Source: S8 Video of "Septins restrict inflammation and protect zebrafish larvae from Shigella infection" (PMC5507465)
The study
The authors inject Shigella flexneri into the hindbrain ventricle of living zebrafish larvae, deplete septins (cytoskeletal proteins) with morpholinos, and test what septins do in inflammation and infection control.

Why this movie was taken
It is the control-morpholino larva, filmed at the same time as a Sept15-depleted larva shown in a separate movie. The larva is Tg(il-1b:GFP-F) x Tg(lyz:dsRed), 3 days post fertilization, given a low dose (0.5-3.0 x 10^3 CFU) of Crimson-S. flexneri M90T. Colours are reassigned: bacteria are green; dsRed in neutrophils (cytoplasmic) is red; farnesylated, membrane-targeted GFP driven by the promoter of il-1b, a proinflammatory cytokine gene, is white. Single panel, confocal maximum intensity projection of 2 µm serial optical sections, one frame about every 3 min for nearly 20 h. The printed clock starts at 20 min post infection and runs from 0 to 19 h 40 min. Scale bar 50 µm.

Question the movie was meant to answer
Where and when is the il-1b reporter switched on during infection, in which cells, and what happens to the bacteria and neutrophils over the same period?

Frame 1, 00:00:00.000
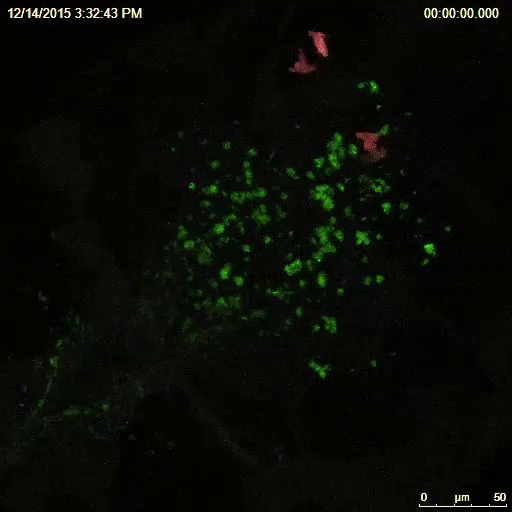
The hindbrain ventricle of this larva, a fluid-filled brain cavity, has just become an infection site and holds plenty of *Shigella* but few neutrophils. At 20 min post infection, the Crimson-labelled bacteria are scattered as single specks and clumps up to roughly 10 µm across, with a dimmer group lying apart from the main cloud. Some clumps are probably bacteria already inside macrophages, which are unlabelled here, though aggregates in the inoculum would look the same. Only three or so dsRed neutrophils are in view. Two sit beyond the bacteria, and one angular, probably crawling cell is at the edge of the cloud, touching or overlapping bacteria in projection.

The il-1b reporter is close to silent: only a faint haze and thin streaks appear, and no dsRed-negative cell is outlined. The neutrophils already carry a pale component with their dsRed. This is too soon for GFP made in response to infection, so it is probably dsRed spill-over or resting expression, and paleness alone will not show il-1b induction in a neutrophil. The reporter shows promoter activity, not release of mature IL-1β, which needs further processing.

In other work, neutrophils and macrophages engulf *Shigella*, and septins can cage bacteria in the cytosol (PMC3764221). With septins intact, this control larva shows how inflammation, neutrophil recruitment and bacterial control normally proceed, for comparison with Sept15 depletion.

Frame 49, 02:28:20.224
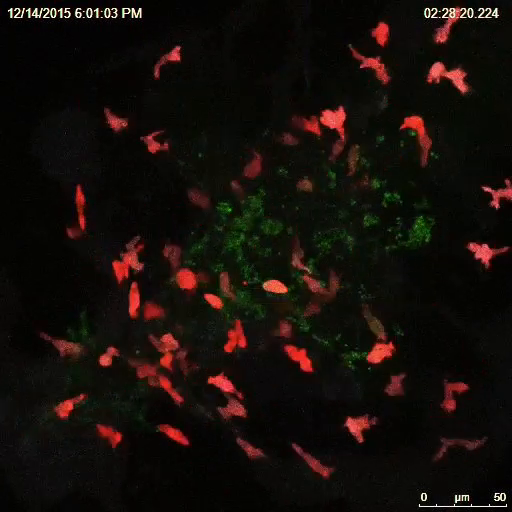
Neutrophils have mobilised in force, turning the ventricle into an acute inflammatory site by about 2 h 48 min post infection. From about three cells, numbers rise only slightly in the first 25 min, then climb to roughly 50. Early arrivals gather along one border of the bacterial cloud; later ones surround and enter it. Most are elongated or branched, as crawling cells are, while some are smooth and rounded, perhaps between migration steps, carried in vessels, or stressed.

Several neutrophils show mixed dsRed and Crimson signal, consistent with uptake of *Shigella*, although overlap in projection is possible. Compact bacterial clumps have become dimmer and grainier, and many outlying specks are gone. Phagocytosis and killing probably contribute, but bleaching or dispersal could too.

The il-1b reporter still outlines no bright cell. Recruitment therefore precedes detectable reporter signal here, probably driven by bacterial products, chemokines or damage signals; the GFP lag means early il-1b transcription cannot be excluded.

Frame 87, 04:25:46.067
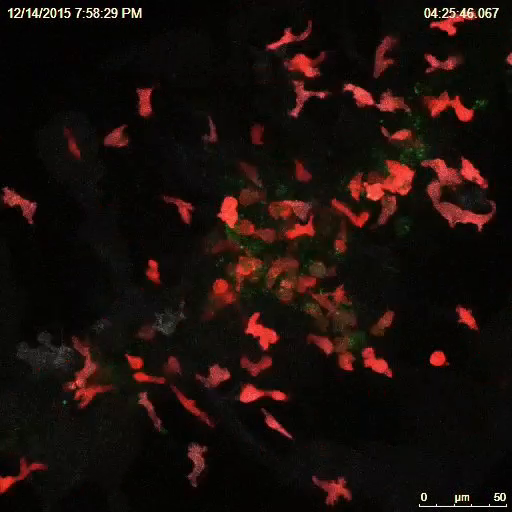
The infection site has moved from recruitment to close neutrophil-bacteria engagement, and the il-1b reporter is now switching on. Neutrophil numbers change less than their arrangement: many pack into the bacterial core, while branched, motile cells remain around it. From about 3 h 27 min on the clock, more core neutrophils look rounded, with dim dsRed mixed with Crimson. This suggests they are loaded with *Shigella*, though depth and overlap contribute, and some may be stressed or dying. Outside these cells the bacterial signal shrinks to sparse grains, and the separate outlying group nearly disappears after neutrophils gather on it. Uptake and killing probably outpace growth, although bleaching could add to the loss.

The first reporter-positive cells emerge between about 3 h 02 min and 3 h 21 min (under 3 h 45 min post infection). One lies at the core margin, barely above background at first; another, soon lobed and brighter, lies beside the outlying focus. Both lack obvious dsRed, so they are probably macrophages, but no macrophage marker confirms this. From about 3 h 50 min the core-margin cell crawls some 80 µm in just over half an hour and is now the branched cell near the lobed one. Detectable il-1b activation thus follows the neutrophil influx and begins in a few motile cells at its margin.

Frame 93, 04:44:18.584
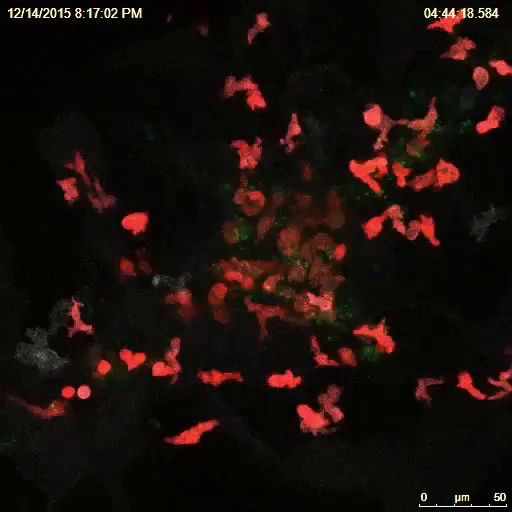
The focus stays in neutrophil-*Shigella* engagement, with little net change in neutrophil number, while the il-1b response persists in a few marginal cells. Branched neutrophils keep crawling and swapping places between frames. The core instead stays packed with dim, rounded cells with mixed dsRed and Crimson signal; some have dsRed rims around a darker centre, consistent with large phagosomes or vacuoles. Fading dsRed could mean stress or membrane leakage, but depth and bleaching could also dim them, and no lysis is clear. Extracellular bacteria remain sparse grains, with no sign of regrowth.

Reporter-positive cells without obvious dsRed now lie on opposite sides of the focus. The one on the far side was barely visible earlier, beside curved neutrophils. The original lobed cell spreads and retracts, and its neighbour elongates toward the core: motile behaviour that supports, without proving, macrophage identity. Some crawling neutrophils look pale, but no paler for their dsRed than the first neutrophils at 20 min post infection, so this does not show il-1b induction in them.

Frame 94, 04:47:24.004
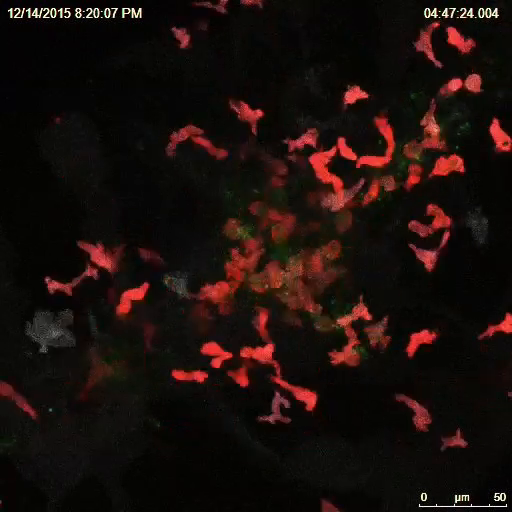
The response holds steady over these 3 minutes: neutrophils keep patrolling and engaging *Shigella* while the il-1b reporter stays on in scattered cells. Peripheral neutrophils move too far to match one by one; several now line up as elongated cells beside the core, perhaps following shared chemoattractant cues or tissue paths. The core stays packed with dim, rounded cells with mixed dsRed and Crimson signal. Its most obvious hollow neutrophil is no longer identifiable, so that shape may not have been a lasting vacuole. Sparse bacterial grains persist without clear growth.

The reporter remains convincing only in cells without obvious dsRed. Several branched or tailed neutrophils around the core look pale while neighbours show strong dsRed alone, but this contrast was already present among neutrophils in the first hour, before any reporter-positive cell appeared. Depth, dsRed level or resting expression could all produce it, so it is not evidence that these cells have induced il-1b. The lobed, probable macrophage has become more compact, and the other dsRed-negative cells remain nearby.

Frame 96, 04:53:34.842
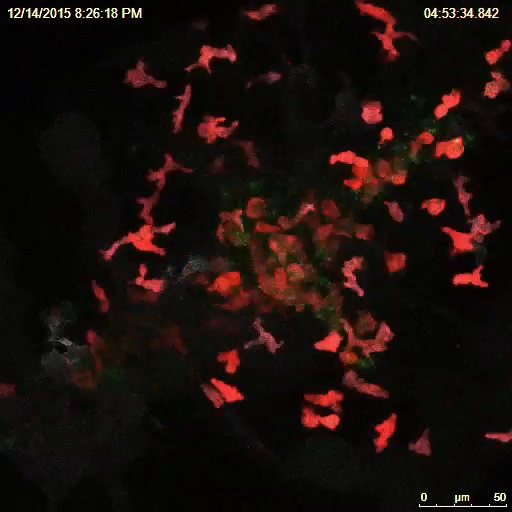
The response stays at the same stage: neutrophils keep working over a largely contained *Shigella* focus, and the il-1b reporter gains no clear new source in these 6 minutes. Neutrophils outside the core crawl and repolarise quickly; a string of them reaches from the far tissue to the core, and 3 minutes later a looser string runs along its flank. They may share guidance cues or a tissue path, but chance alignment is possible. Dim, rounded cells with mixed dsRed and Crimson signal stay packed in the core, bacterial grains remain sparse, and neither regrowth nor further clearance is evident.

The probable macrophages are also active. The lobed one opens gaps, then spreads into pieces beside dim dsRed-positive cells at the outlying focus, while its neighbour stretches along the core margin. Neutrophils press against the far-side cell, leaving it hard to see, so it has not necessarily lost expression. A branched, pale neutrophil below the core, probably the same cell throughout, keeps both signals together while moving. Its paleness therefore belongs to the cell rather than to an overlapping neighbour, but it is no stronger than in the earliest neutrophils and need not report il-1b.

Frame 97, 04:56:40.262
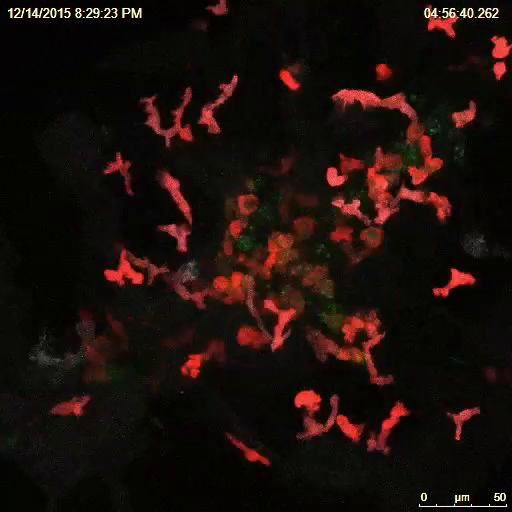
Neutrophils still patrol a contained *Shigella* focus, but over these 3 minutes more of them gather at the smaller bacterial patch beside the core, on the side of the far probable macrophage. Cells that were separate and rounded or short there are now replaced by elongated, branched ones touching end to end. Local attractants from bacteria or engaged neutrophils could draw them in, as in swarming in other tissues, but one interval cannot separate this from chance crossing of fast cells. Bacterial grains persist between them without clear loss or growth. A rounded cell nearby has a dsRed rim around a dim, Crimson-tinged centre, consistent with a neutrophil holding bacteria in a large vacuole.

With neutrophils no longer pressed against it, the far-side cell is visible again as a compact, reporter-positive cell without obvious dsRed. It had therefore been obscured, not switched off. The lobed probable macrophage draws out into a curved band toward the outlying focus, while its neighbour rounds up against passing neutrophils.

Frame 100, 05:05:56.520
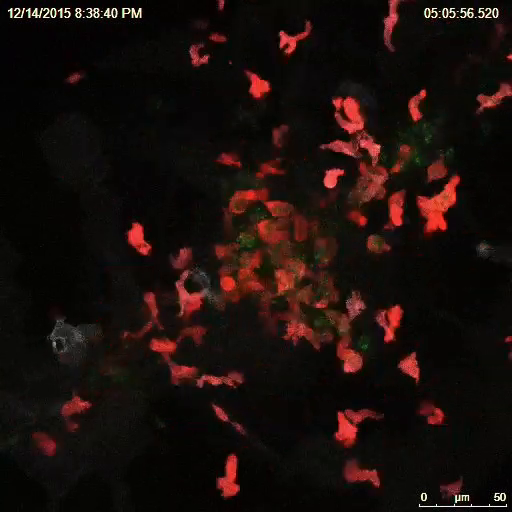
Peripheral neutrophils keep redistributing while the contained focus changes little. The end-to-end gathering at the smaller bacterial patch loosens within 3 minutes, and the cells are more dispersed now, leaving Crimson grains behind. This weakens the swarming idea and favours brief visits by fast patrolling cells. The rounded neutrophil nearby, however, stays in place throughout with a Crimson-tinged centre inside its dsRed rim. That persistence makes internalised *Shigella* more likely than chance overlap, although the bacteria's viability is unknown.

The il-1b response stays scattered. The lobed probable macrophage compacts, respreads, then contracts around a small membrane-lined hole, perhaps a gap between ruffles or a large macropinosome; it contains no obvious bacteria. Its neighbour branches, then curves along one side of an open space over 10 µm wide whose other side is a curled dsRed neutrophil. The two cells are therefore in contact or closely apposed, rather than one cell holding a large phagosome. A pale, ruffled neutrophil crawls at the core margin, within the paleness neutrophils have shown from the start. Bacteria show no clear regrowth.

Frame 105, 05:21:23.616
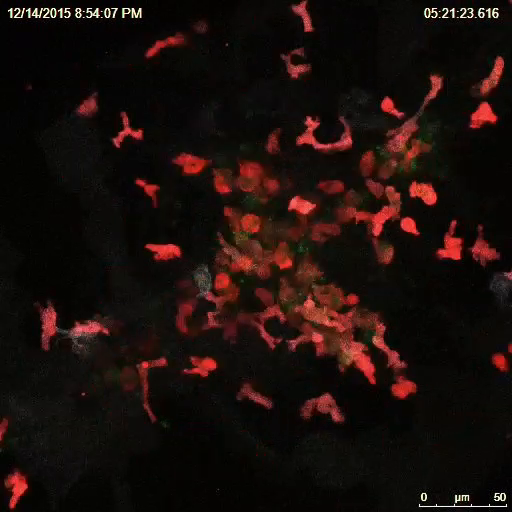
Neutrophils keep working over *Shigella* foci in brief visits. They line up along the smaller bacterial patch, leave it largely bare by 05:15, then one long-tailed cell returns as the grains persist. At the opposite flank of the core, separate crawling cells converge into a dense, elongated stream by the end, covering a cluster of grains. Local attractants could hold them there, but this needs to last beyond one frame. Covered bacteria are not necessarily cleared.

The Crimson-containing neutrophil stays put but draws out into a teardrop, so it is probably alive and still deforming.

The lobed probable macrophage loses its hole within 3 minutes, which favours a ruffle, gap or transient macropinosome over a lasting phagosome. Its neighbour and the curled neutrophil separate just as fast, so their apposition was brief; the neighbour becomes branched, then compact. The lobed cell ends as thin strands between two neutrophils, while the far-side cell shifts about 20 µm outward. Reporter signal thus stays in a few motile, dsRed-negative cells that repeatedly touch neutrophils without settling.

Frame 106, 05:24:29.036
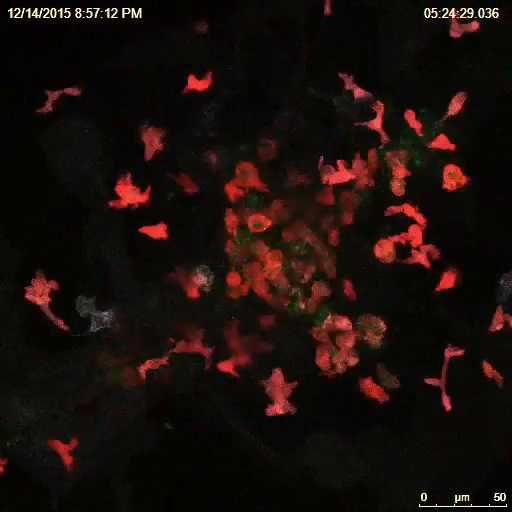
The dense neutrophil stream on the flank of the core does not hold: within 3 minutes it gives way to a tight knot of about half a dozen or more rounded cells beside the core, roughly 30 µm across, which leaves the *Shigella* grains at the core edge exposed again. Some streaming cells probably rounded up and adhered while others crawled away, but such fast cells cannot be matched one by one. Several knot cells look pale, but no more than neutrophils did before the reporter came on, so contact in the knot has not visibly induced il-1b. A dim cell beside the knot carries pale and Crimson signal with little dsRed; it could be a macrophage with bacteria or a fading neutrophil.

The smaller bacterial patch loses its long-tailed visitor but keeps its grains. The teardrop-shaped, Crimson-containing neutrophil is probably the round cell now in the same place, with crawling neutrophils beside it.

As its neutrophil neighbours move off, the lobed probable macrophage respreads from strands into two lobes, while its neighbour stays compact.

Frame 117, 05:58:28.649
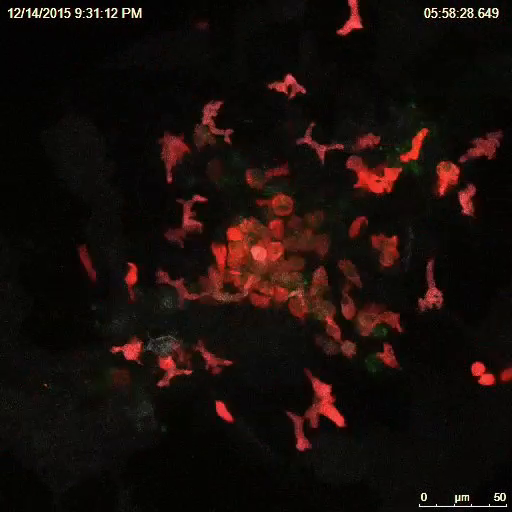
Neutrophils consolidate around the main *Shigella* focus over these 34 minutes: rounded cells pack a smaller core, and fewer bacterial grains show between them. Uptake probably contributes, although covering by cells or bleaching would look similar. The knot on the core's flank loosens within about 6 minutes, but neutrophils keep occupying that site. Two dim Crimson patches about 10 µm across now lie there with little dsRed, perhaps bacteria in unlabelled macrophages or in neutrophils that have lost dsRed.

One core neutrophil keeps its dsRed rim and dim, Crimson-tinged centre while drifting roughly 15 µm, which supports a lasting bacteria-containing vacuole in that cell. At the smaller patch, neutrophils gather and disperse repeatedly, which points to local attraction, yet grains persist.

The il-1b response reorganises rather than clearly expanding. The lobed probable macrophage and its neighbour converge into faint, veil-like membranes between core and outlying focus, and can no longer be told apart. The far-side cell is no longer identifiable at its old site. Crawling neutrophils keep their initial paleness without any gain, so no spread of il-1b into neutrophils is detectable.

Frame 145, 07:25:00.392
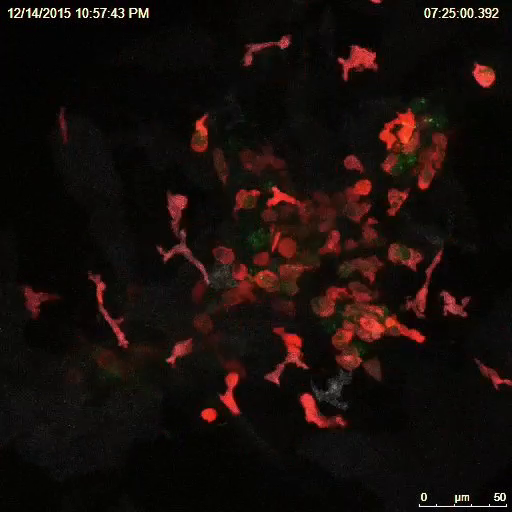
The compact neutrophil core comes apart over these 86 minutes, reversing the consolidation I described last. The loss is gradual rather than a single event: dsRed-bright area in the core falls from soon after 06:05 and is roughly halved by the end, with visibly looser clusters from about 06:57. Several rounded neutrophils with dsRed rims and Crimson-tinged centres now lie toward its far flank, so neutrophils holding *Shigella* probably move or are displaced outward. Many remaining core cells are dimmer, which fits stress, dsRed loss, depth or bleaching; no lysis is clear.

As cells part, a grainy *Shigella* patch shows in the core by 07:09. This is probably uncovering rather than regrowth, and means the earlier loss of grains was partly masking by cells. Bacteria also persist at the smaller patch, where neutrophils come and go, then partly encircle it by the end.

The il-1b response becomes clearer in two dsRed-negative, probable macrophages, separately visible by 06:13–06:26. They round up, spread and ruffle; one now borders the core, the other its lower flank. The second could be relocated or newly activated. Neutrophils gain no reporter signal over their starting level.

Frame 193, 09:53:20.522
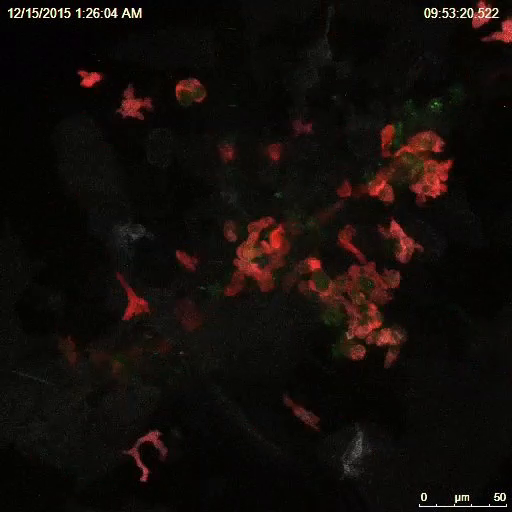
Neutrophils are regrouping into separate clusters while the wider infiltrate thins. Dim cells in the upper core gradually drop out, and dsRed-bright area falls by about a third between about 07:45 and 08:15, through migration, death, dsRed loss or bleaching. The others gather late into tight clusters, in the core centre, on its far flank and at the smaller patch, suggesting local attraction or adhesion around remaining *Shigella*. Crimson signal in the core is now weak and mostly cell-associated, but exposed grains persist at the smaller patch, so clearance is incomplete. One Crimson-filled neutrophil stays put for about two hours, then rounds up about 25 µm away, so it probably retains bacteria without promptly lysing.

The il-1b response spreads outward among motile dsRed-negative cells. The lower-flank probable macrophage extends long branches around 08:39–09:04, then compacts and ends about 40 µm farther out. A second lies well beyond the core by 09:28; it may be the former core-border cell or newly activated.

The reporter also comes on in a different cell type. A broad, stationary polygonal cell beside the smaller patch is now faintly lit, and another, well apart from the bacteria, gains a thin membrane outline from about 08:20. They are probably epithelial; zebrafish epidermal cells express il-1b after injury (PMC5360449). Neutrophils still show no gain.

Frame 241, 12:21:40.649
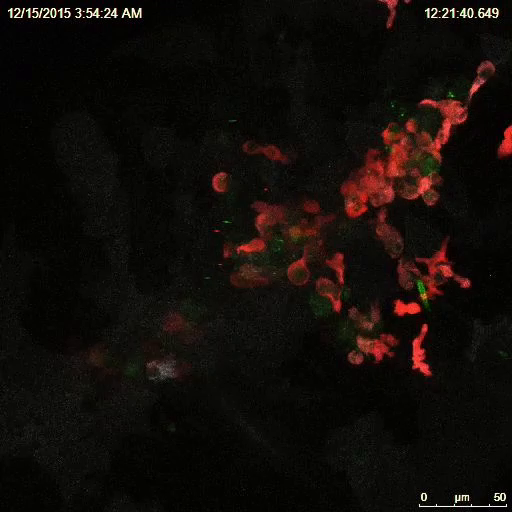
Neutrophils now concentrate at the smaller *Shigella* patch. The cluster there grows from about 10:42 into the densest one, while the core centre loosens and the far-flank cluster thins. Local attraction probably draws some cells across, but the infiltrate also seems to be replenished: very bright, smooth dsRed cells appear near 10:18, and others at the far flank around 11:32. Similar strongly dsRed, little-pale cells were among the first arrivals, so their look does not date their il-1b state.

A large, hollow neutrophil with a Crimson-tinged centre stays near one site in the core for about two hours, consistent with durable containment. Grains remain exposed at the patch and in the core without clear growth. A bright Crimson spot at 11:56 and an 18 µm streak nearby at the end may be a moving bacterial load, though debris is possible.

The il-1b response is mobile. The lower-flank probable macrophage curls into a ring about 10:00–10:12, then branches and crawls back about 75 µm in some 20 minutes, slipping among the far-flank neutrophils by 10:37, where it is lost from view. Another is seen beyond the smaller patch, most clearly around 10:42–11:32. One dsRed-negative cell, probably the same throughout, migrates about 80 µm and compacts beside dim dsRed and Crimson remnants. The stationary polygonal cells keep their faint outlines.

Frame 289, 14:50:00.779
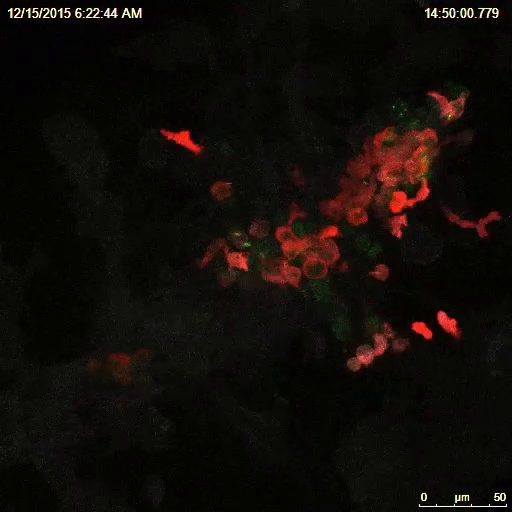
Neutrophils settle into two lasting clusters around the remaining *Shigella*. The cluster at the smaller patch stays dense throughout, while core cells regroup by about 13:11, so adhesion or local attraction now outweighs dispersal. Very bright, strongly dsRed-positive neutrophils keep crossing the surrounding tissue, supporting continued recruitment or patrolling.

Internalised bacteria seem durably held. A hollow core neutrophil with a Crimson-tinged centre keeps its site from about 13:11, and another at the patch's outer end carries bright puncta. Dim, grainy Crimson patches with little dsRed persist below the core, perhaps in unlabelled macrophages or dying neutrophils. Neither clear growth nor complete clearance is visible. The bright streak disappears by 12:46 and a later spot is equally brief, favouring debris over a lasting bacterial load.

The distant probable macrophage is gone by 12:46, but another dsRed-negative cell comes in from beyond the smaller patch at about 12:40. From about 12:59 to 13:48 it keeps thin branches at the exposed bacterial grains, as a macrophage sampling the focus might, then fades from view. The polygonal, probably epithelial cells stay in place with clearer membrane outlines. Neutrophils, including the pale group below the core, show no reporter gain over their starting level.

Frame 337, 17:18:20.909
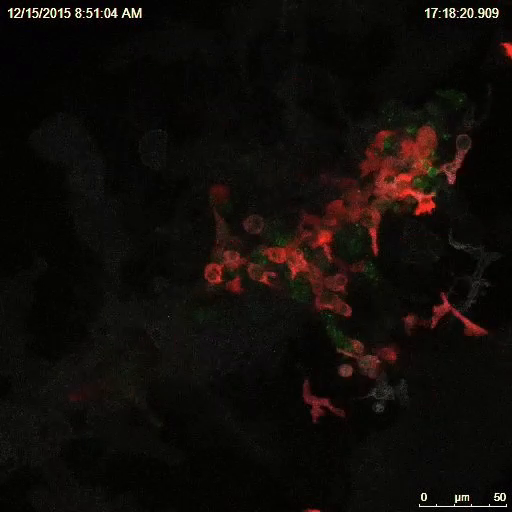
The il-1b response brightens again in dsRed-negative cells at the margin, while neutrophils keep holding the *Shigella* foci. A probable macrophage appears beside the small neutrophil group below the core by about 15:17, becomes clearly branched by about 16:00 and remains near there, changing shape. Another becomes visible beyond the patch cluster around 16:53 and ends as a thin, branched network nearly 50 µm long. They could be newly activated or returning cells. The stationary polygonal cells near the patch stay outlined, so weak il-1b activity probably continues in epithelium too. Rounded and crawling neutrophils still look no paler for their dsRed than the earliest ones.

The patch cluster stays packed, but core neutrophils loosen into a band reaching toward it. Bright dsRed neutrophils still cross the surroundings, consistent with continuing recruitment. The hollow core neutrophil lasts to at least 16:28, then can no longer be identified.

Bacteria are not cleared: compact Crimson bodies about 5 µm wide become distinct at the patch cluster's edge from 16:04. Uncovering, bacteria-laden cell remnants or limited local growth could explain them. Grainy Crimson patches below the core shift without clear expansion, possibly within unlabelled or dying cells.

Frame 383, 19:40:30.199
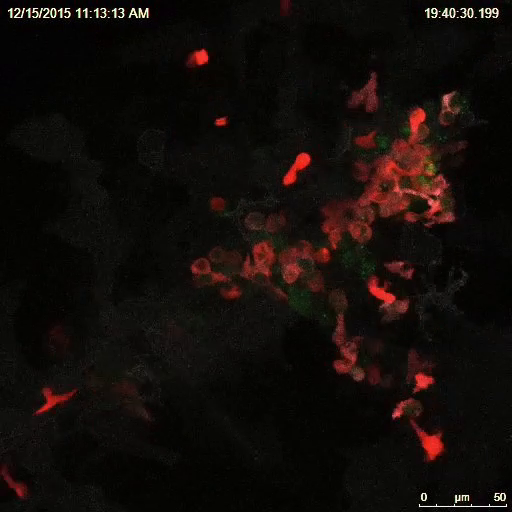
Neutrophils still hold, rather than clear, the *Shigella* foci at the end of filming, 20 h post infection. The patch cluster stays packed, with compact Crimson bodies persisting at its edge, while the core remains a loose band of rounded cells. More bright dsRed neutrophils crawl through the surrounding tissue, including far from the bacteria, so recruitment or patrolling has not stopped.

Below the core, an elongated Crimson body without dsRed leaves the small neutrophil group, drifts about 20 µm and merges with the patch under the core by 18:04. It is not lost, and a neutrophil with a Crimson-tinged centre was already beside it at 17:33, so its disappearance need not mean uptake. An unlabelled cell may be carrying these bacteria. The merged patch persists without clear growth.

The il-1b response stays sparse and mobile. The probable macrophage beside the small group is gone by 17:43. The branched one beyond the patch cluster, probably the same cell, repeatedly extends and retracts, reaching the small neutrophil group by about 18:50. Another faint, dsRed-negative cell comes in from beyond the patch at about 17:50, reaches its edge by about 18:15 and ends spread above the core. Several polygonal, probably epithelial cells near the patch and beyond the core now have clear membrane outlines. Some neutrophils have pale rims, but within the range seen at the start.

